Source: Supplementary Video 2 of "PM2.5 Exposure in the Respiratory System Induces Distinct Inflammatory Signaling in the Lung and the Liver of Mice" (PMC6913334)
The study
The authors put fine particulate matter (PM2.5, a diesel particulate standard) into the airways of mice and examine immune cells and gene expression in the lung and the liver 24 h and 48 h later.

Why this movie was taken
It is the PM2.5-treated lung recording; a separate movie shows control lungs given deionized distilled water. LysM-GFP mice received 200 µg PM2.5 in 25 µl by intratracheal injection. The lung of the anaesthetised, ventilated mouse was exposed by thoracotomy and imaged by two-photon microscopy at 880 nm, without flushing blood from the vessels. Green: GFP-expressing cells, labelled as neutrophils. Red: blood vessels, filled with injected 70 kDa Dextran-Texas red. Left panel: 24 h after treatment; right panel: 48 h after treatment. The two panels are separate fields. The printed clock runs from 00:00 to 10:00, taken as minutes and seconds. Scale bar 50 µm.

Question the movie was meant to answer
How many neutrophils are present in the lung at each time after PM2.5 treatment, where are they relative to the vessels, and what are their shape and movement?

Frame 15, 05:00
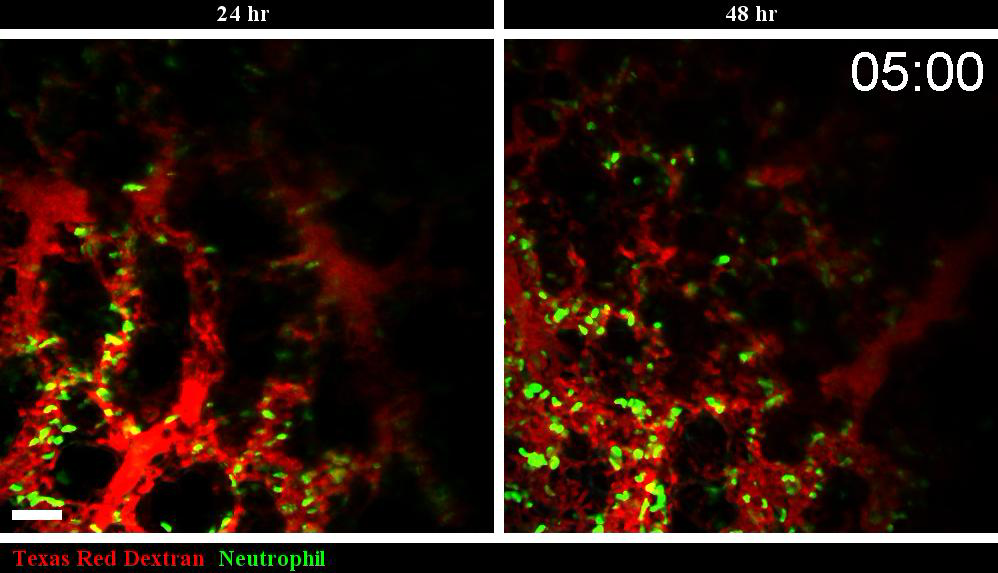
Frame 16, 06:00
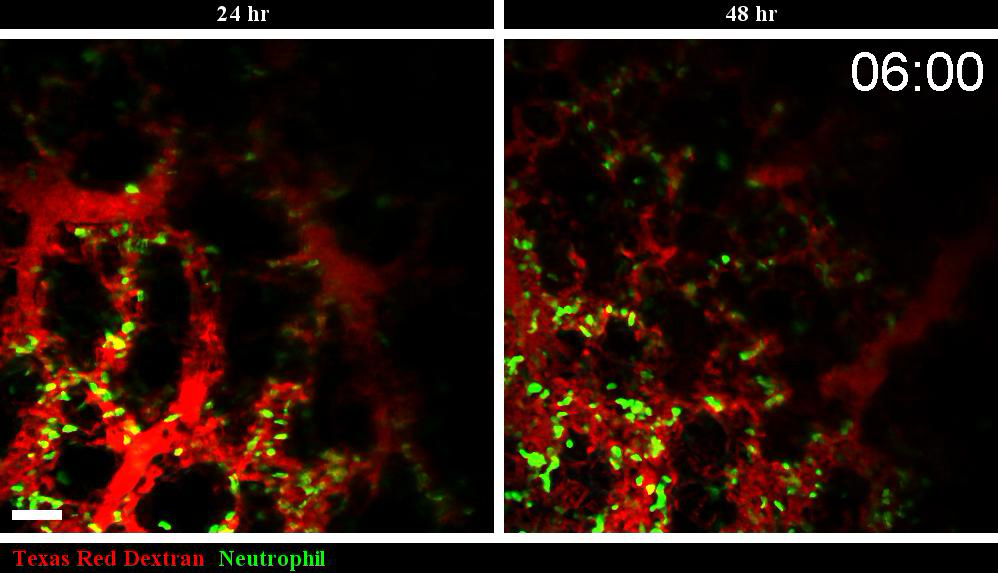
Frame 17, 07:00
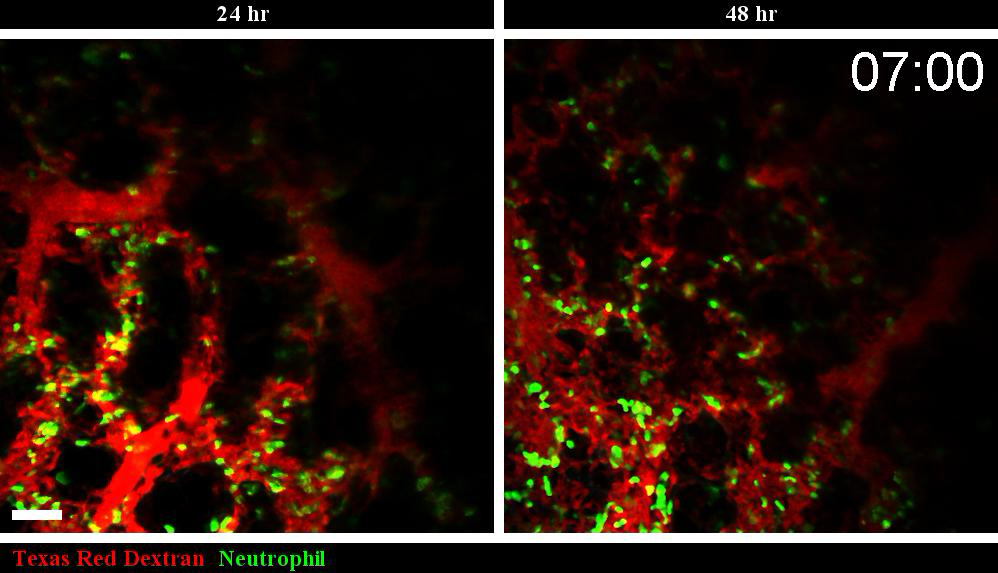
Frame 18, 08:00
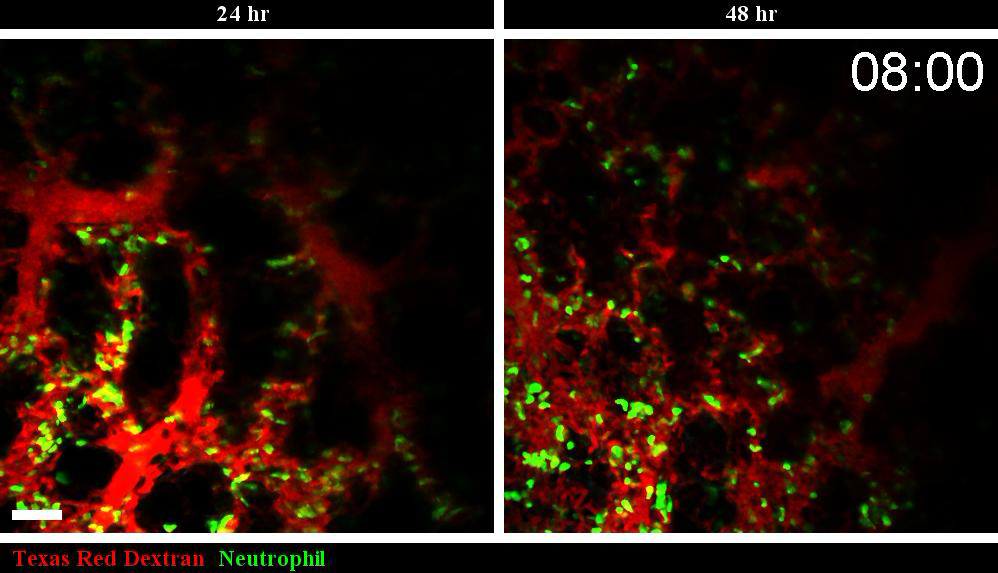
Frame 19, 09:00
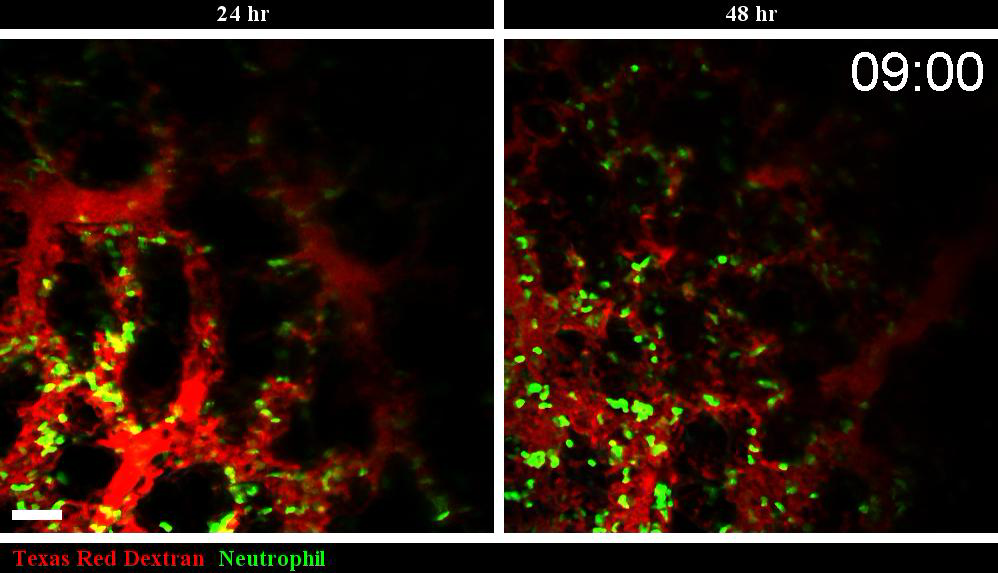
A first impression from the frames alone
One wall of an airspace fills with neutrophils while the opposite wall stays nearly free of them. Seen: from 05:00 to 10:00 GFP-positive cells build up into dense clusters on the left septum. The mid-sized vessel wall across the same airspace keeps only a few small cells. Both walls are perfused with dextran and lie in the same optical plane, so the opposite wall acts as a rough internal control against general brightening or a simple focus change. Established: neutrophils are held in alveolar capillaries much more than in larger pulmonary vessels. Inference: retention may depend on the capillary segment, or this septum may be a local site of activation such as a particle deposit. The two walls may tilt differently through depth, so focus is not fully excluded.

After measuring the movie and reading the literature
White cells crowd one lung wall, spare another
In one mouse lung given diesel particles a day earlier, white blood cells end up crowding one air-sac wall and almost missing from the wall opposite, but much of the apparent ten-minute build-up appears as the imaged depth shifts, and similar local gains occur in a water-treated lung.

First, what could not be tested: there is no z-stack, no particle channel and one frame per minute, so depth, cause and the arrival of single cells stay open. The finding is one pair of walls in one field of one mouse.

The end state is real. In pixels that carry dextran through the last five frames, green cells cover 38% of the septum and 2% of the wall across the airspace, at equal dextran brightness. This holds at three thresholds, and the capillary-like upper part of the opposite wall is 0-3% throughout.

The build-up is much less clean. At 00:00 a thin wall crosses the right-hand airspace and the lower septum is hardly perfused in the plane. Between 03:00 and 05:00 septal dextran doubles, its pattern decorrelates, and septal green jumps from 10% to 27%. About half of the gain falls in these two steps. The septum and its cells came into view together, so the opposite wall is not a valid internal control for that interval.

After 06:00 green still rises from 26% to 38% while mean dextran in cell-free septal pixels is flat, and merged patches double in size. But the septal dextran pattern keeps drifting from its 06:00 form (correlation 0.81 by 10:00, against 0.96 for the opposite wall). The upper septum shows no steady rise; the gain sits in the lower septum, where cell-free dextran rises a little too. Some real packing is likely, not shown.

It is not peculiar to particles. Among non-overlapping windows with steady dextran, a late gain above 10 points occurs in 3 of 41 here, 2 of 31 at 48 h, and 3 of 49 in the water-treated 48 h lung; cell-poor perfused windows are common in every panel. The sheet further right gains cells as well. Vessel size may explain the solid trunk in the opposite wall, since neutrophils are known to engage lung capillaries rather than larger vessels, but not the empty mesh above it, and a panel-wide calibre split went the other way.

The paper counts cells only at 10 min, finds no difference, and argues that imaged cells adhere inside vessels; Figure 1b contains the asymmetry without comment, and Figures 2 and 3 do not address it. The nearest opened work shows neutrophils arresting at inhaled-particle hotspots; growing clusters and capillary trains are also known.

Judgement: ordinary patchy retention of neutrophils, its growth exaggerated by depth or inflation change.

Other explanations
1. The whole build-up is depth or inflation change (about 30%). For: the 03:00-05:00 jump; septal pattern keeps drifting after 06:00 while the opposite wall does not; in the scan the steepest windows gain cell-free dextran 1.3-1.6 fold. Against: flat mean dextran in cell-free septal pixels after 06:00, patch size doubling, and one steady-dextran septal window gaining 20 points at ratio 1.11.
2. Local activation, such as a particle deposit, drawing cells to this septum (about 7%). For: largest late gain of any lung panel in the overlapping scan; precedent in PMC12594175. Against: no particle channel; 3 of 41 steady windows gain here versus 3 of 49 in control; neighbouring tissue gains too.
3. Display gain, bleed-through or saturation as main cause (under 3%): main vessel red nearly steady (129 to 142); the opposite wall, at equal dextran, gains almost no green.
4. Surgery- or ventilation-induced recruitment: fits any real late part and the control; not separable here. The authors themselves note surgery may inflame the organ.

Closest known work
Nearest: PMC12594175 (opened): lung intravital imaging; neutrophils arrest in microvessels near inhaled nanoparticle hotspots. Same: patchy accumulation in particle-exposed alveolar capillaries. Differs: particles imaged, 30-90 min after aerosol, several mice. Left as new here: only one example at 24 h after instilled diesel dust, with no particle map.
PMC8089477 (opened): marginated lung neutrophils slow and form growing intravascular clusters after E. coli; cites dog-lung imaging of capillary, not arteriole or venule, engagement. Differs: bacterial trigger.
PMC12077900 (opened): neutrophil trains retained in lung capillaries after kidney injury, beginning within minutes. Differs: remote injury, 3D imaging.
PMC11615809 (search listing only): intravenous quantum dots recruit neutrophils in lung microvessels.

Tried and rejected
Whole-panel phase correlation gave zero shift throughout and is uninformative, probably locked to static pattern; a local search shows no sideways shift above 2 px. A scripted local shift failed on a library argument and was redone. The global calibre split went against the vessel-size reading. My first reading that the septum is stable after 06:00 was weakened by a check (pattern correlation with 06:00 falls to 0.81) and narrowed. My first reading that late gain is larger than in control rests on overlapping windows; the non-overlapping steady-dextran count shows no excess. Single-cell tracking not attempted: 60 s frames, merging cells. Frames 1-9 are a title card.

